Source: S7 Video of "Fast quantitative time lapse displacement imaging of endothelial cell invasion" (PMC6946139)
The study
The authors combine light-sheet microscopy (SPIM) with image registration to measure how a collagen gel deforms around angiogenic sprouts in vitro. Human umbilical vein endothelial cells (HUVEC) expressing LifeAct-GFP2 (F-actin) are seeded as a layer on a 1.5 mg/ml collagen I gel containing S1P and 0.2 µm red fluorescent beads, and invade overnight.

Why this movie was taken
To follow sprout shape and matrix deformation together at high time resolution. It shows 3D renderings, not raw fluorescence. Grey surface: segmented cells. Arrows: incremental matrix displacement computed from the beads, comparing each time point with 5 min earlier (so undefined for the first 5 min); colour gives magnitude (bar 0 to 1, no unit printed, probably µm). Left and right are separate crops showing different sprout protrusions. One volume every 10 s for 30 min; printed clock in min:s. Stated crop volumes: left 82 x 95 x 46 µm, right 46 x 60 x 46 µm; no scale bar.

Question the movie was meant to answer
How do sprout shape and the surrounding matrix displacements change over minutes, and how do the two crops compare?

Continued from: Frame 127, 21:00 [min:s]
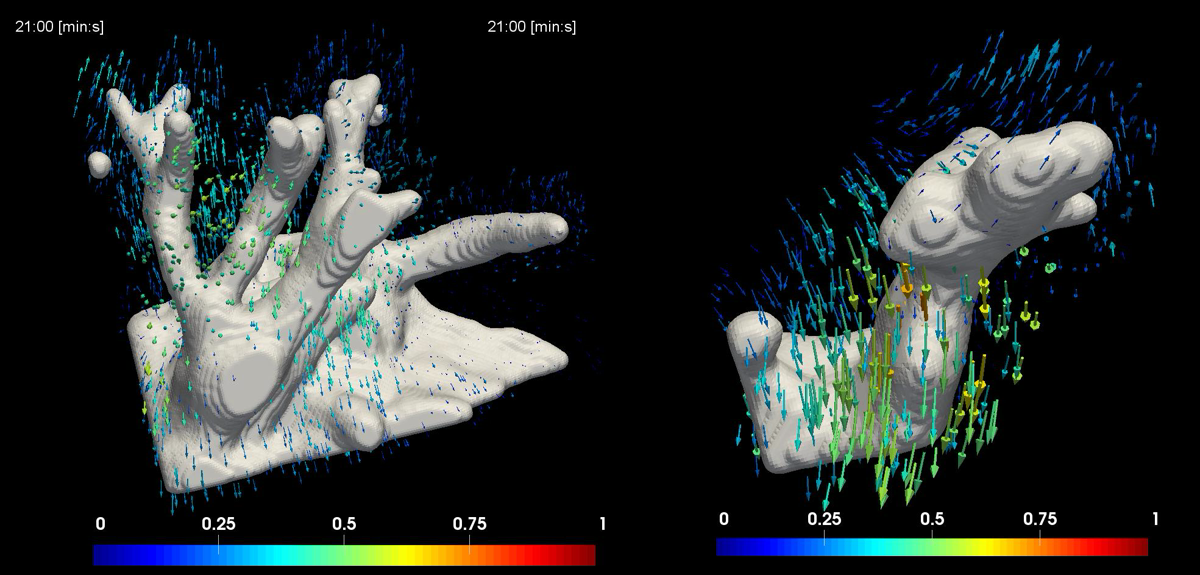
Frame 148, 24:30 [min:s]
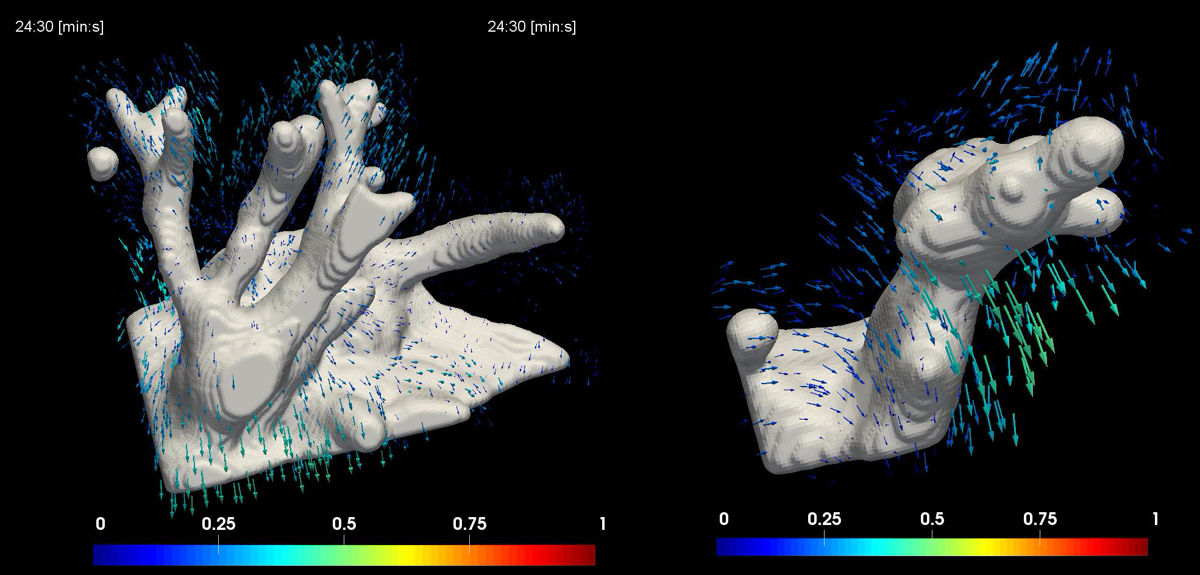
The right sprout keeps moving protrusive activity to the side opposite its withdrawn arm, while the large downward displacement of collagen below its head dies away. The small prong thickens and lengthens, the blunt arm above it advances slightly, and the old low-arm side draws in further, consistent with actin assembly shifting across the head.

Displacement under the head is mostly 0.6–0.8 until 23:40, with the strongest arrows near 0.9 just below the withdrawn arm; it weakens from 23:50 and is mostly below 0.25 around the head at 24:30. Only beside the trunk under the growing arms does matrix still move down and outward, at 0.4–0.5. Since the comparison now starts at 19:30, much of the recoil I favoured may have occurred before then, alongside the low arm's withdrawal; collagen moving back after 23:40 would also fit. Outward motion above the head peaks near 0.5, then fades, so sustained pushing is doubtful.

The left sprout is growing too: the lobe on the side of its rear process lengthens into a slender new arm that reaches nearly as high as the older tips by 24:30, probably through local actin assembly, with only mild matrix motion around it. Bursts at its base (22:40) and forked process's stalk (24:00) are probably noise; milder downward basal motion persists.

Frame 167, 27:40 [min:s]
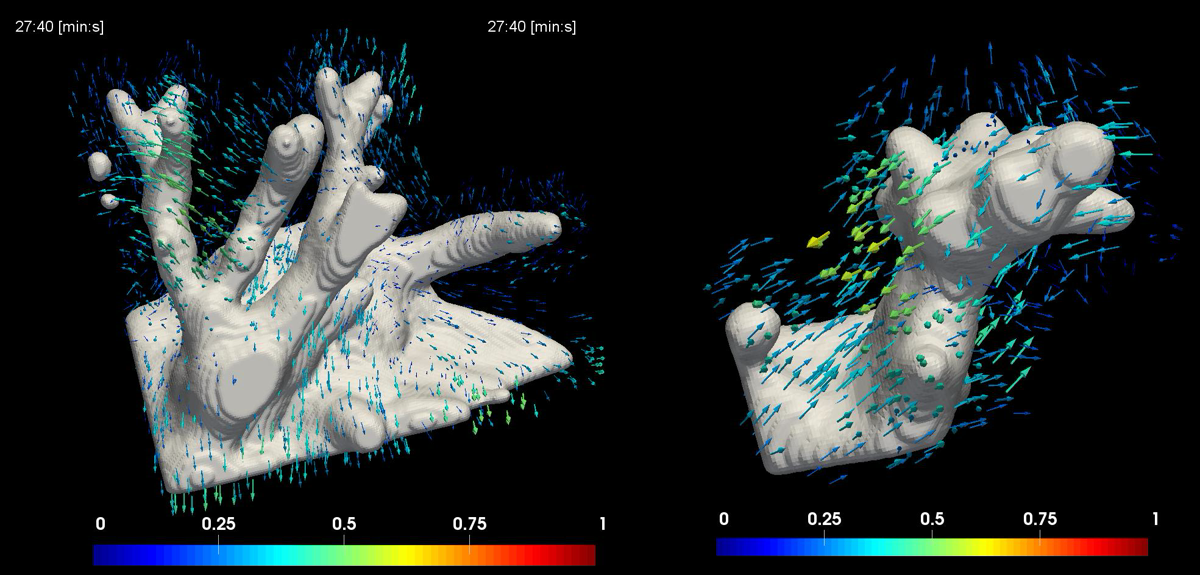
The right sprout starts probing again on the side where it gave up its low arm, and its collagen stops moving down. Bumps rise on top of the head and on the old low-arm shoulder by about 25:00–25:10, and the shoulder bump grows into a distinct lobe by 27:40, probably through renewed actin assembly. The prong beneath the blunt arm tapers as it persists, while the blunt arm draws back slightly.

Beside the trunk, downward motion fades by 26:40, then turns obliquely upward at 0.4–0.5, and collagen beyond the blunt arm moves in toward the head. Actomyosin may be pulling again. Near the new lobe, however, matrix that moved inward at 26:00 moves outward at 0.5–0.65 by 27:40. Pushing is possible, but strong line-of-sight motion at 27:10 makes rotation or registration distortion a serious alternative.

In the left sprout, the new arm on the rear process climbs level with the older tip beside it, making a clear fork, while the prong of the central process in front shortens. Mild downward basal motion continues; sideways motion along the forked stalk is too brief to call a pull. The detached body beside that process shrinks as a smaller one appears, so my steady-growth reading at 21:00 no longer holds.

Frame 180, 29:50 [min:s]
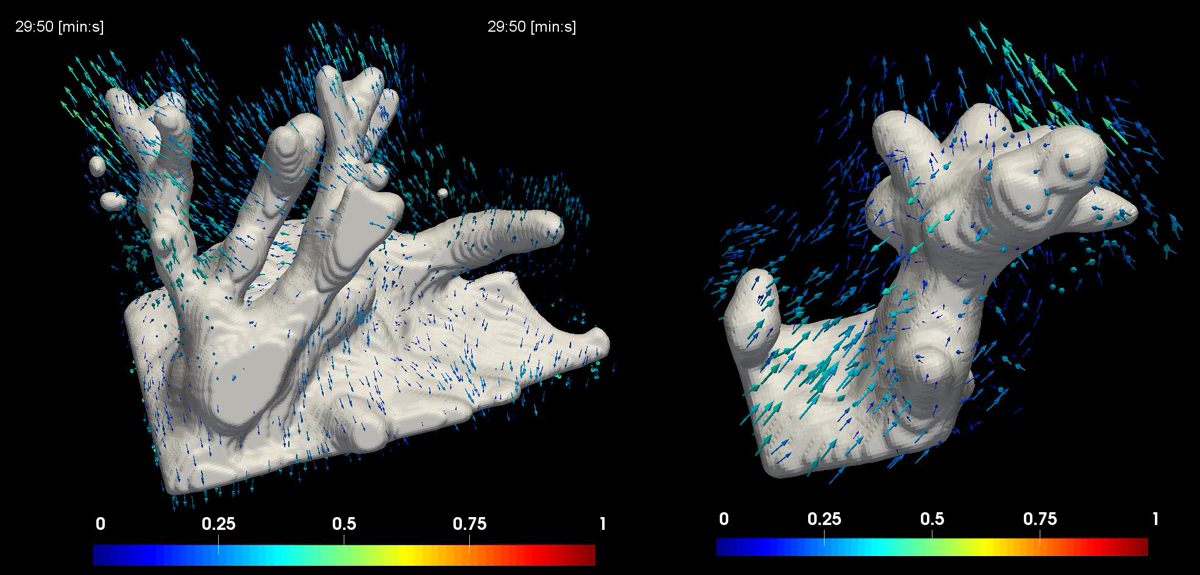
The right sprout keeps building protrusions on its old low-arm side while its pull along the trunk eases. The new lobe lengthens into an upright arm, its growth slowing after 28:00, and a rounded bump swells beneath it by 28:20 and persists, probably through local actin assembly. The prong beneath the blunt arm extends slightly as the blunt arm draws back. At the outer corner of the base, a knob grows taller.

Displacement near the new arm surges to about 0.7 along the line of sight at 28:00, but for one step only; otherwise it stays mostly near 0.3–0.4 as the arm extends, so the strong push I considered at 27:40 is unlikely. Upward motion beside the trunk mostly fades, although collagen near the base still moves toward it at 0.3–0.4. Above the blunt arm, matrix now moves outward at 0.35–0.5 from 29:10, replacing the inward motion; release of that pull is plausible while the arm retracts.

In the left sprout, the rear process keeps its new fork while the prong of the central process in front is almost absorbed. Its basal sheet spreads abruptly only at 29:50 with little matrix motion, probably a segmentation change. Tip motion in both crops has similar direction on screen, so shared drift remains possible.

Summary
HUVECs invade collagen by extending actin-rich protrusions, gripping fibres through integrins and probably pulling with actomyosin; myosin and adhesions were not imaged. The right sprout's collagen moved up along its trunk, with displacement near the top of the scale from 05:00 to 09:40. This eased by 12:30, partly resumed at 13:00–14:00, then faded. The sprout meanwhile changed shape: its low arm shortened in the first two minutes, lengthened slightly at 12:00–14:00 and was resorbed between about 15:00 and 20:00, while lobes on the opposite side merged into a blunt arm and a prong emerged beneath it from 20:20. Collagen below the head moved down from about 18:20, mostly at 0.6–0.8 from about 20:00 to 23:40, which could be elastic recoil. This ended by 24:30, and a weaker upward motion followed around 27:40. A new arm grew on the old low-arm side from about 25:00. The left sprout kept its broad base and main processes but also remodelled: its forked process lost a small prong by 12:30, its slanted middle process shortened, and the process behind it grew a new arm by about 25:00. Displacement there was usually below half scale.

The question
The movie answers this partly. Shape and matrix motion both change within minutes, but not in step. Both sprouts gain and lose protrusions. The right one moves its matrix more during two periods, until about 12:00 (typically 0.4–0.55 against 0.3–0.35) and again at 19:00–24:00; otherwise the two are similar. Its matrix switches from strong upward motion (07:10) to weaker oblique motion (14:00), downward motion (21:00) and low displacement (29:50). The left crop's strongest bursts usually last one ten-second step, and step-to-step changes in the two crops tend to coincide, so shared registration noise is likely. Because arrows compare positions five minutes apart, they show neither held tension nor force, and they cannot time events precisely. Residual drift is not excluded, and two crops cannot show how sprouts differ in general.

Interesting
First, arm movement and matrix motion seem loosely coupled: collagen moved strongly at 07:10 while the low arm's length barely changed, moved toward the head at 13:00–14:00 while that arm lengthened, and moved only modestly during the arm's fastest resorption (16:00–18:00). Other sprouts show pulling and pushing side by side, with retracting protrusions pulling less (PMC4763258). However, another sprout in this study retracted with displacement saturating a 0–2 scale, so weak coupling is not general. I am moderately confident; imaging myosin and adhesions alongside beads, then inhibiting Arp2/3 or ROCK, would test it.

Second, collagen hauled up early later moved down as the low arm was resorbed. This could be recoil after release, a pull from the cell layer, or drift. Confidence in recoil is low to moderate; laser-cutting the arm, with distant beads as a drift reference and displacement measured against a cell-free state, would separate these.

Third, a new arm arose where one had been lost about five minutes earlier. The site might keep protrusive signals or aligned fibres, but with one case this is a guess. Many sprouts, with Rac/Cdc42 reporters and fibre imaging, would show whether regrowth sites are non-random.

